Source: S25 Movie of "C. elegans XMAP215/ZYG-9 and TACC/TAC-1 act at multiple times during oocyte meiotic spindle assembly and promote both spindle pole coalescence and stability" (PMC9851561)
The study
The authors use fast-acting temperature-sensitive alleles of zyg-9 (XMAP215) and tac-1 (TACC), shifting temperature during live imaging of oocytes inside whole worms, to test when these microtubule regulators are needed in meiosis.

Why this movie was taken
It illustrates how pole foci were measured. One control oocyte in meiosis I is moved from 15°C to 26°C at the multipolar stage. GFP::ASPM-1 (cyan/teal) marks spindle poles; mCherry::H2B (magenta) marks chromosomes. Pale spheres are Imaris 'Spots' fitted by software to the GFP signal, with size set by region growing; they are not cell structures. The orange sphere is an added marker for the upshift. Single-panel spinning disk 3D view; stacks of 20 µm (1 µm steps) every 10 s, 67 frames, played at 5 frames per second. Scale bar 1 µm. No clock. The caption calls it the same recording as S11 Movie, but S11 is a different strain; probably S13 is meant (unsure).

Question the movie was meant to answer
Where and when are GFP::ASPM-1 foci detected, and how do their number, size and brightness change over time?

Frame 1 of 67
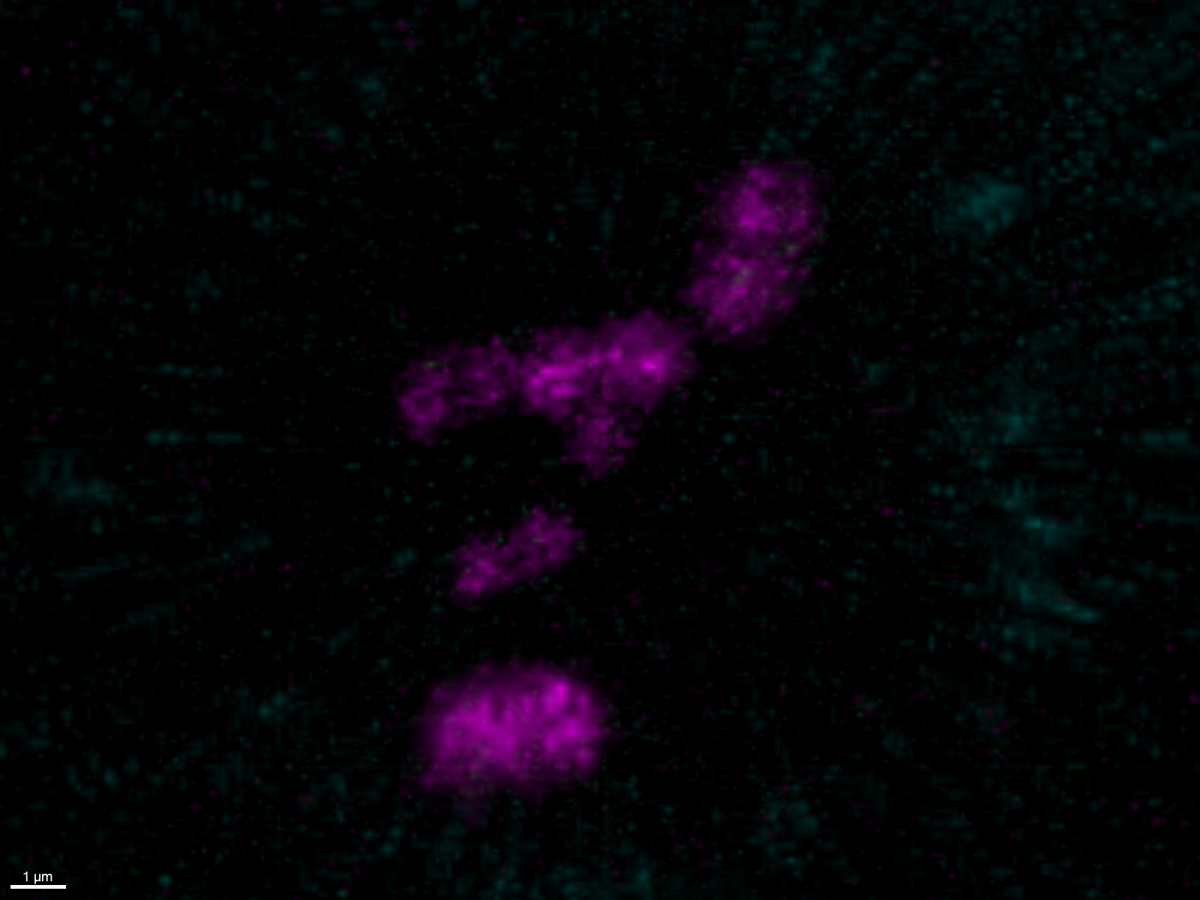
A C. elegans oocyte must build its meiosis I spindle without centrosomes, so no ready-made organizers define where the poles will lie. From other work, microtubules first gather around the chromosomes as the nuclear envelope breaks down. Their ends are then clustered into many small pole foci, which coalesce into two poles flanking six bivalents (paired homologs held together by a crossover). ASPM-1 concentrates at those foci and acts with LIN-5 and dynein, so GFP::ASPM-1 reports where and when poles form. ZYG-9 and TAC-1 regulate the microtubules beneath. This control oocyte, warmed at the multipolar stage, will show how normal foci behave across the temperature shift, the baseline for judging the mutants.

For now the oocyte has not organized any poles. H2B marks condensed chromosomes as separate or touching bodies scattered over roughly 10 µm, some two-lobed as bivalents should be, though overlap in this projection prevents a sure count of six. They share no alignment, and ASPM-1 forms no compact focus beside them; no Spots are fitted. ASPM-1 signal is only faint and diffuse, mostly away from the chromosomes. The oocyte is probably near nuclear envelope breakdown, with the dim central zone perhaps being nuclear space. No upshift marker is present, so it is presumably still at 15°C.

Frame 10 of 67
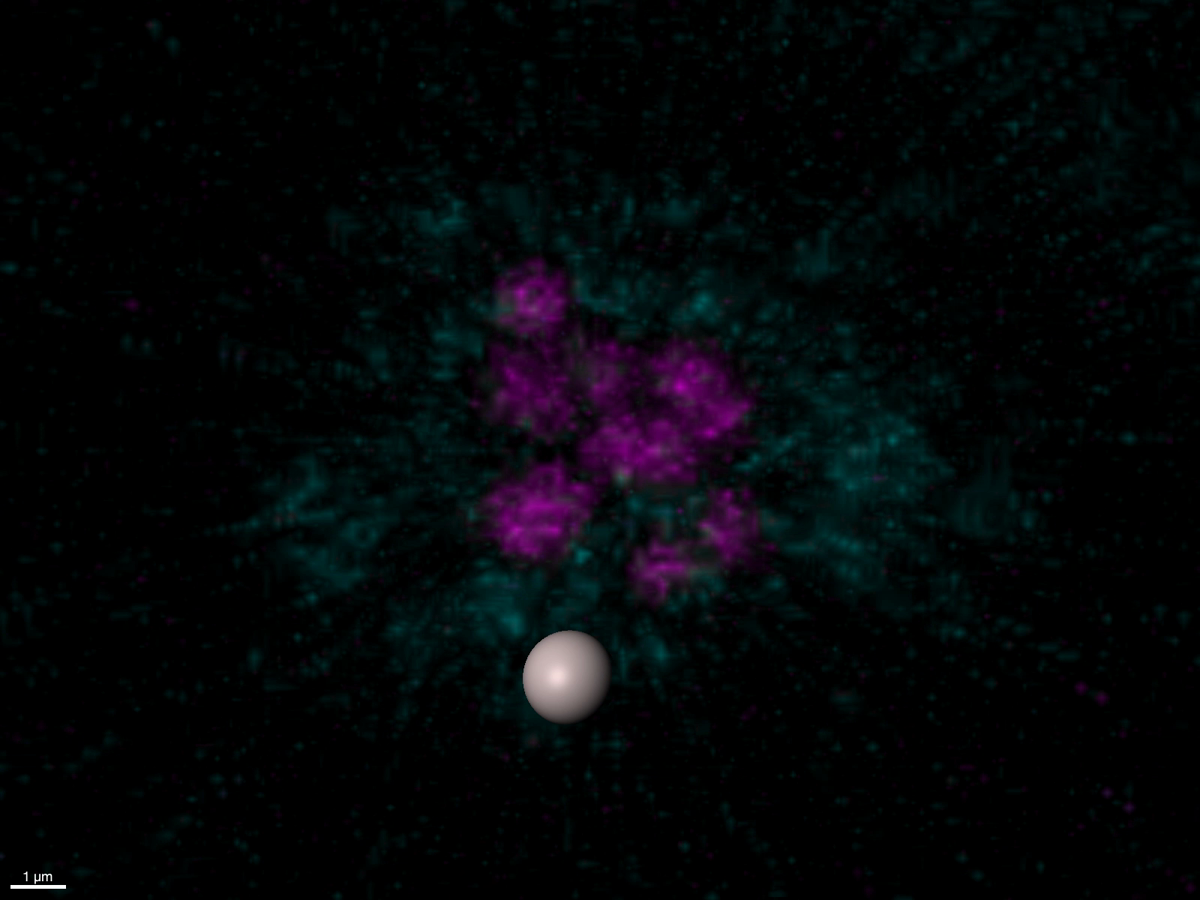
The oocyte is gathering its chromosomes and building an ASPM-1-rich shell around them, the step before definite poles. Over about 90 s the H2B-marked bivalents draw in from a spread of more than 10 µm to a loose cluster about 6 µm long. Much of this comes within the first 20 s, when rotation or worm movement could contribute, and more follows later. ASPM-1 enters the formerly dim zone between the chromosomes, and by now surrounds them as a patchy halo. This fits nuclear envelope breakdown, as suspected, with a microtubule cage probably assembling and contracting around the chromosomes, although tubulin is unlabelled.

The first Spots have just been fitted: a small one beside one end of the cluster, then a larger one beyond the opposite side 10 s later. One focus is unlikely to have jumped that far; the software is probably catching transient local enrichments in diffuse ASPM-1. The larger Spot is therefore weak evidence for a mature pole. No upshift marker has appeared.

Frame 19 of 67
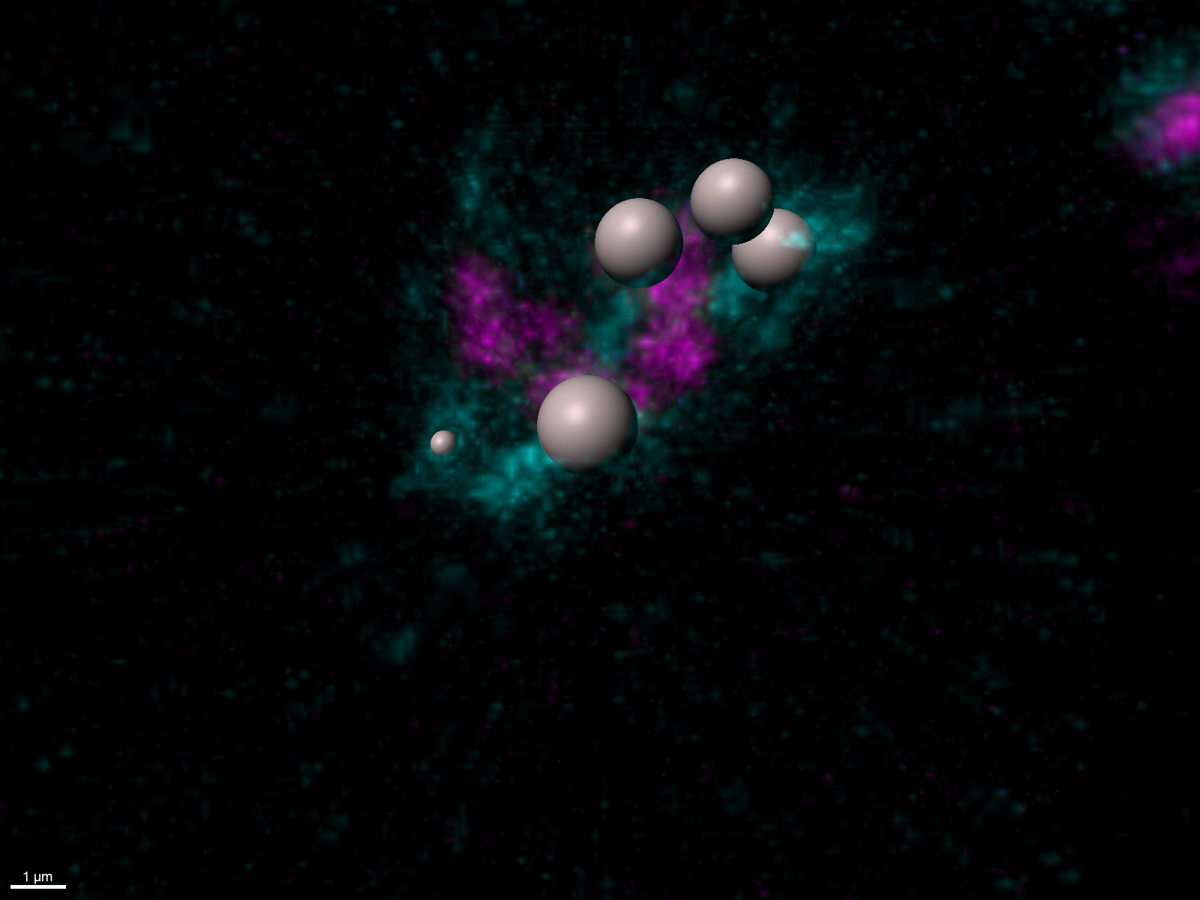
The oocyte has entered the multipolar stage: the diffuse ASPM-1 shell is condensing into several discrete foci around the chromosomes. Spots rise from one to about eight within 30 s, then fluctuate between about five and ten, peaking about 20 s ago, and stand at five now. With single-frame swings this large, and a bright ASPM-1 patch at one end not centred under any Spot, the drop is not yet proof of merging. The ASPM-1 itself is more telling: it has brightened against a darker cytoplasm and gathered mostly on two opposite flanks of the chromosomes, with some between them. That is an early hint of a bipolar axis, probably from motor-driven clustering of microtubule ends, although neither motors nor tubulin is visible.

The bivalents have packed into a tighter, V-shaped group about 5 µm across, still unaligned. A second H2B body with ASPM-1 beside it enters the view, probably a neighbouring oocyte's or embryo's spindle shifted in by worm movement. No upshift marker has appeared, so this clustering presumably occurred at 15°C.

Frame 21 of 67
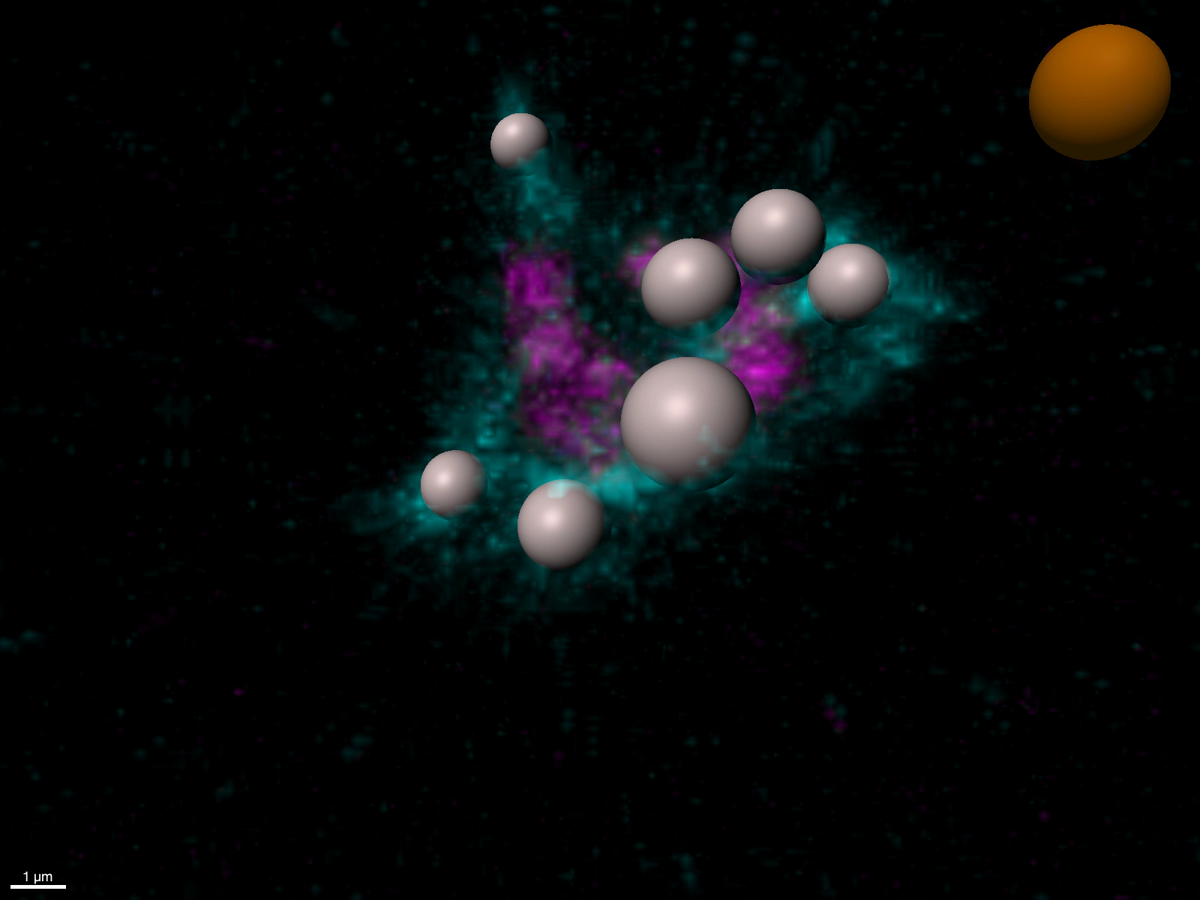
The oocyte is still clearly multipolar when the upshift marker appears, so the warming to 26°C begins with several immature poles still unresolved. Spots rise from five to six to seven over 20 s. At least part of this is existing ASPM-1 crossing the detection threshold: the bright patch that lacked its own Spot now has one, as does a faint arm extending beyond one end of the chromosomes. That arm has brightened, giving ASPM-1 three prominent corners and weakening my earlier hint of a bipolar axis.

Microtubule ends are probably still being gathered locally, before these clusters coalesce. The largest Spot widens from about 1.8 to 2.4 µm, but region growing may be taking in neighbouring ASPM-1, so it need not be a dominant pole. The bivalents remain in an unaligned V. Because the sixth Spot precedes the marker, and the seventh coincides with it, neither can be credited to heat.

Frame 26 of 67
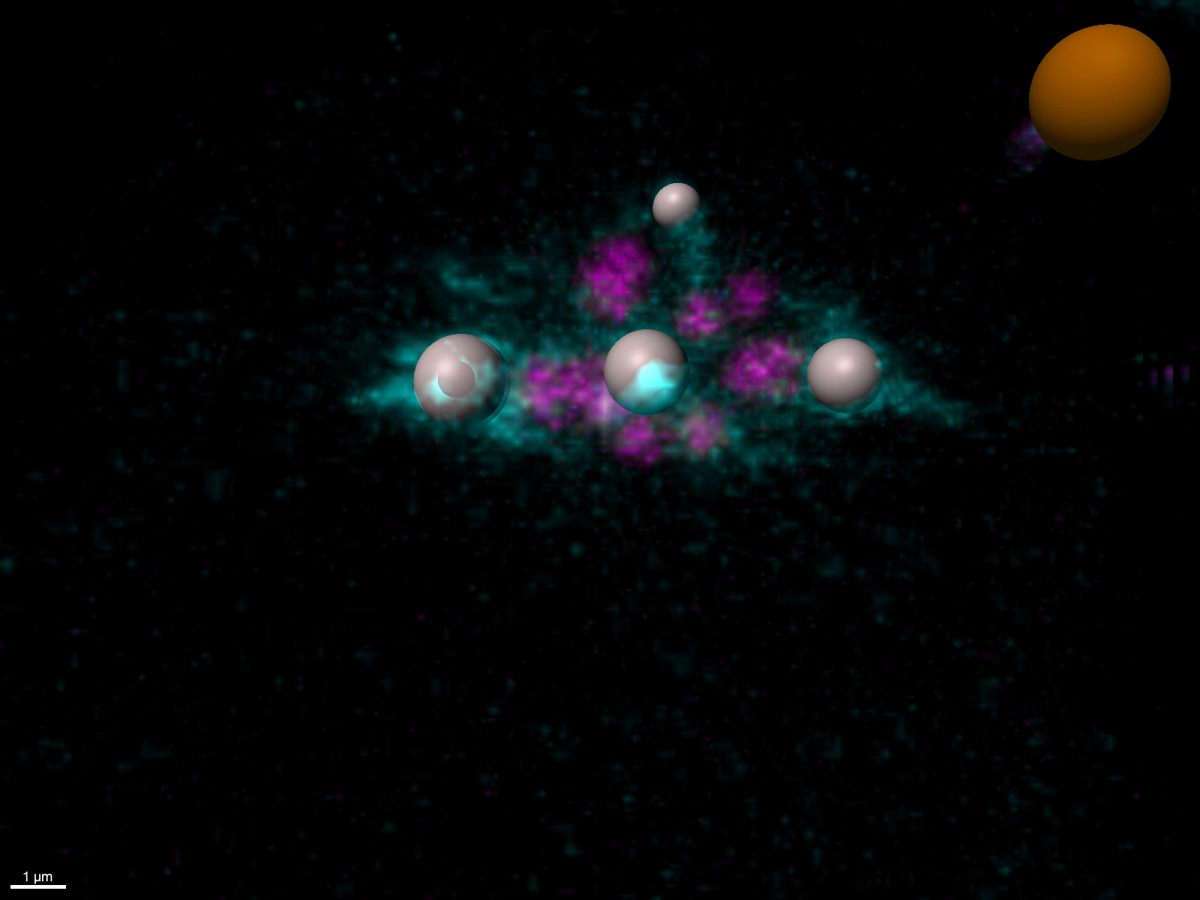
The oocyte is now consolidating its many pole foci: about 30 to 50 s after the upshift, ASPM-1 is concentrated at two tapered ends on opposite sides of the chromosomes, with a focus between them and a faint third arm. Spots rise briefly to about nine, then drop to four within 10 s and stay at four or five. That persistence suggests real coalescence, though the sharp step coincides with a change in spindle orientation, probably worm movement or rotation, so not every lost Spot is a merger. The third arm now projects about 3 µm from the line between the ends, down from about 5 µm, but tilt could foreshorten it.

The bipolar axis I discounted earlier is thus re-emerging, probably as dynein-dependent clustering gathers microtubule ends. The bivalents have spread from their packed V into distinct bodies, still unaligned. Consolidation evidently continues at 26°C in this control, although the movie cannot show whether warming speeds it.

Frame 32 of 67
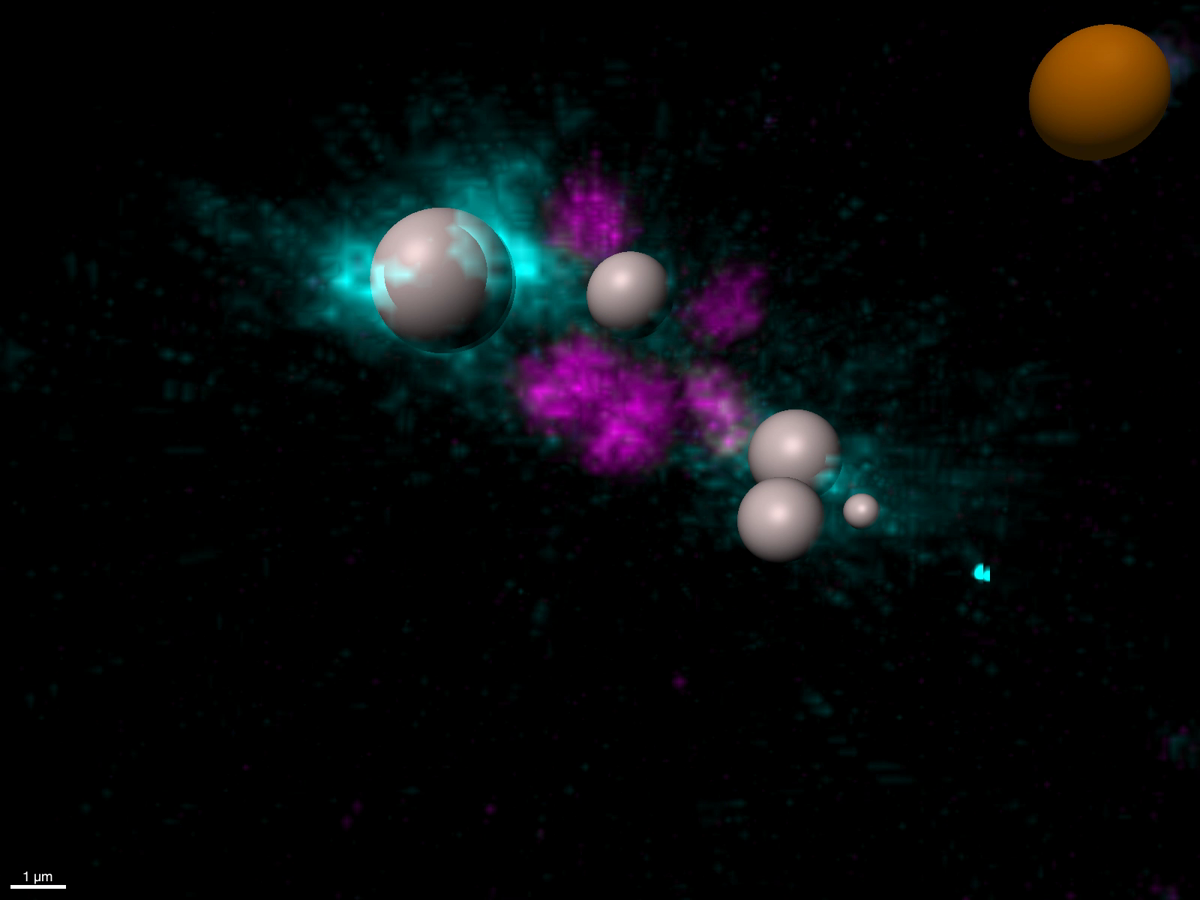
The oocyte is turning its multipolar array into a nearly bipolar spindle, with most ASPM-1 now at two opposite ends. The bright focus among the chromosomes first forms a bridge toward one end. Within about 20 s its separate Spot is gone, a dense patch adjoins that end's Spot, and the centre dims. This sequence supports coalescence better than simple detection loss; minus-end clustering by dynein probably draws the focus in. That pole is now the clearly stronger one: its Spot widens from about 1.7 to 2.6 µm, and its ASPM-1 goes from about twice to about 2.5 times that of the other pole. The third arm also fades.

Spots reach two about 100 s after the upshift, then rebound to five: one between the chromosomes and three crowded at the weaker, more diffuse pole. ASPM-1 there is one loose streak, and most of the added Spots lie over little signal, so faint enrichments crossing threshold probably inflate the count. The projected separation of the poles varies between about 6 and 7.5 µm while the Spots shrink and regrow in step, which fits the whole spindle moving in depth rather than changing length. The bivalents lie between the poles in fewer, larger-looking groups, probably partly overlapping, and are not yet aligned.

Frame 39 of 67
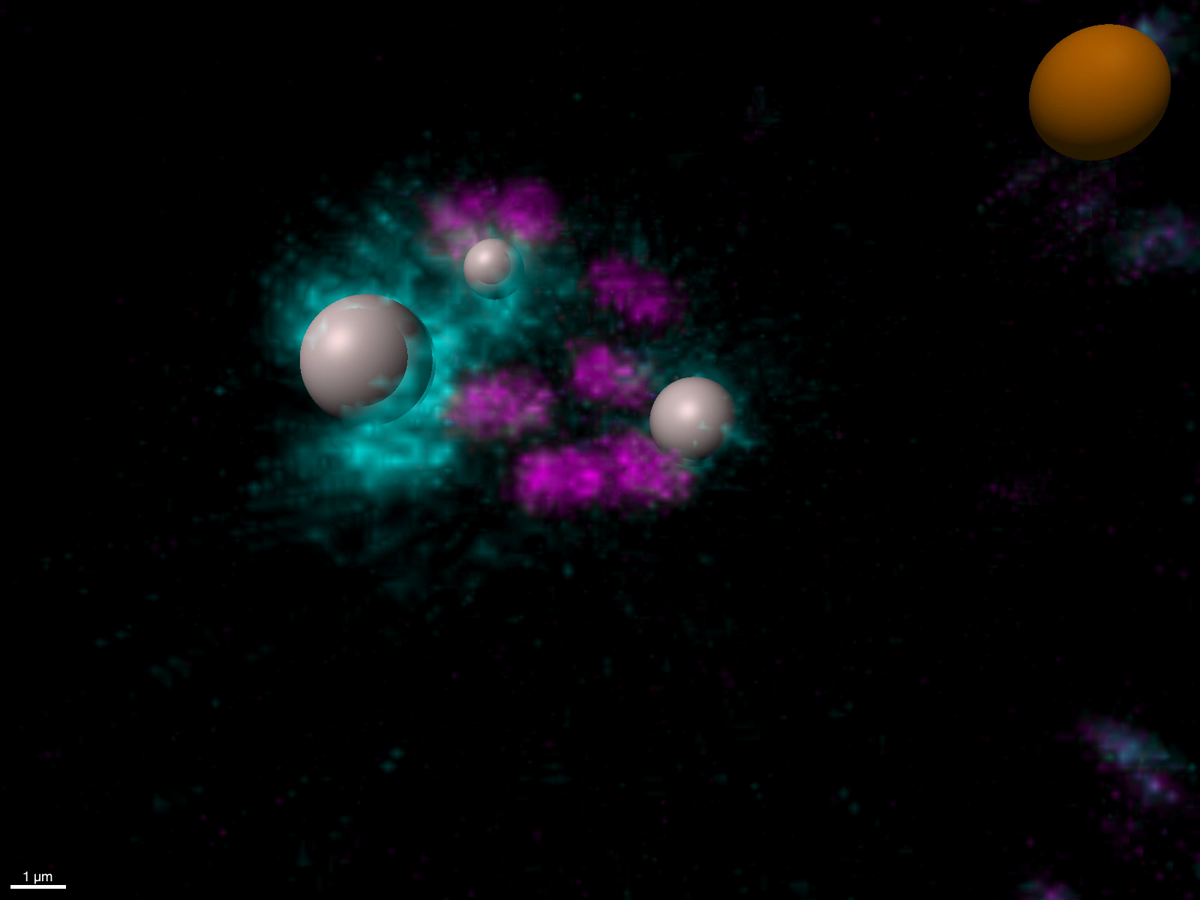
The oocyte begins to resolve its weaker pole while its stronger pole loosens, so bipolarity is close but not secure about 180 s after the upshift. The crowded foci at the weaker pole give way within 20 s to one Spot, which is fitted as two at a single later time point, over two lobes of ASPM-1, before one Spot returns and holds for the last 30 s. This is better evidence of coalescence than the total, which drops to two, rises to four or more and is now three. Opposite, ASPM-1 spreads into a broad, uneven crescent with a branch toward the chromosomes at one side, where a small Spot remains. A larger Spot held beside those chromosomes for about 30 s, then vanished; with little ASPM-1 beneath it, I would not call that a merger.

The crescent may be a pole whose microtubule bundles are not yet tightly joined, or one tilted into view. The poles' projected separation falls from about 7 to 6 µm, so tilt or real shortening is possible. The large H2B clump opens into separate bodies, now roughly six as expected for bivalents, still without a shared plate.

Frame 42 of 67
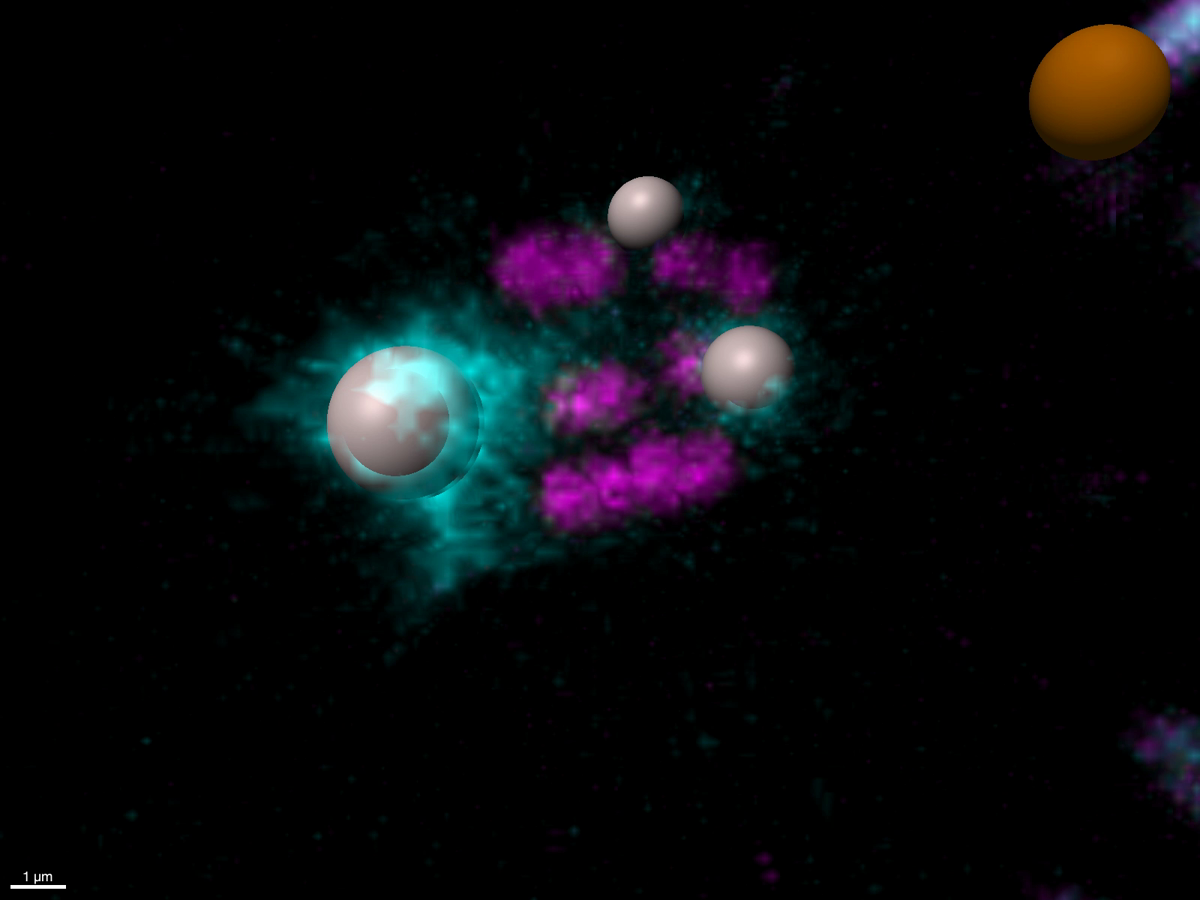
The oocyte pulls its loosened stronger pole back together, so the crescent seen earlier was a passing state rather than a pole coming apart. About 190 s after the upshift, ASPM-1 still bridges from that pole to the neighbouring bivalent, although the small Spot there has gone. Within 10 s the bridge fades as signal gathers around one large Spot, which reaches about 2.8 µm, up from 2.4. Inward clustering, probably by dynein, fits this sequence, but tilt could contribute. A short side arm of ASPM-1 now extends from this pole, so focusing is incomplete.

The opposite pole keeps a single Spot about 6 µm away but holds far less ASPM-1. A third Spot appears outside the bivalents, where faint ASPM-1 arose 10 s earlier: perhaps a small stray focus, or only a threshold crossing. The bivalents now lie in roughly three rows along the pole-to-pole axis, suggesting they are orienting on the spindle, but they do not yet share a plate.

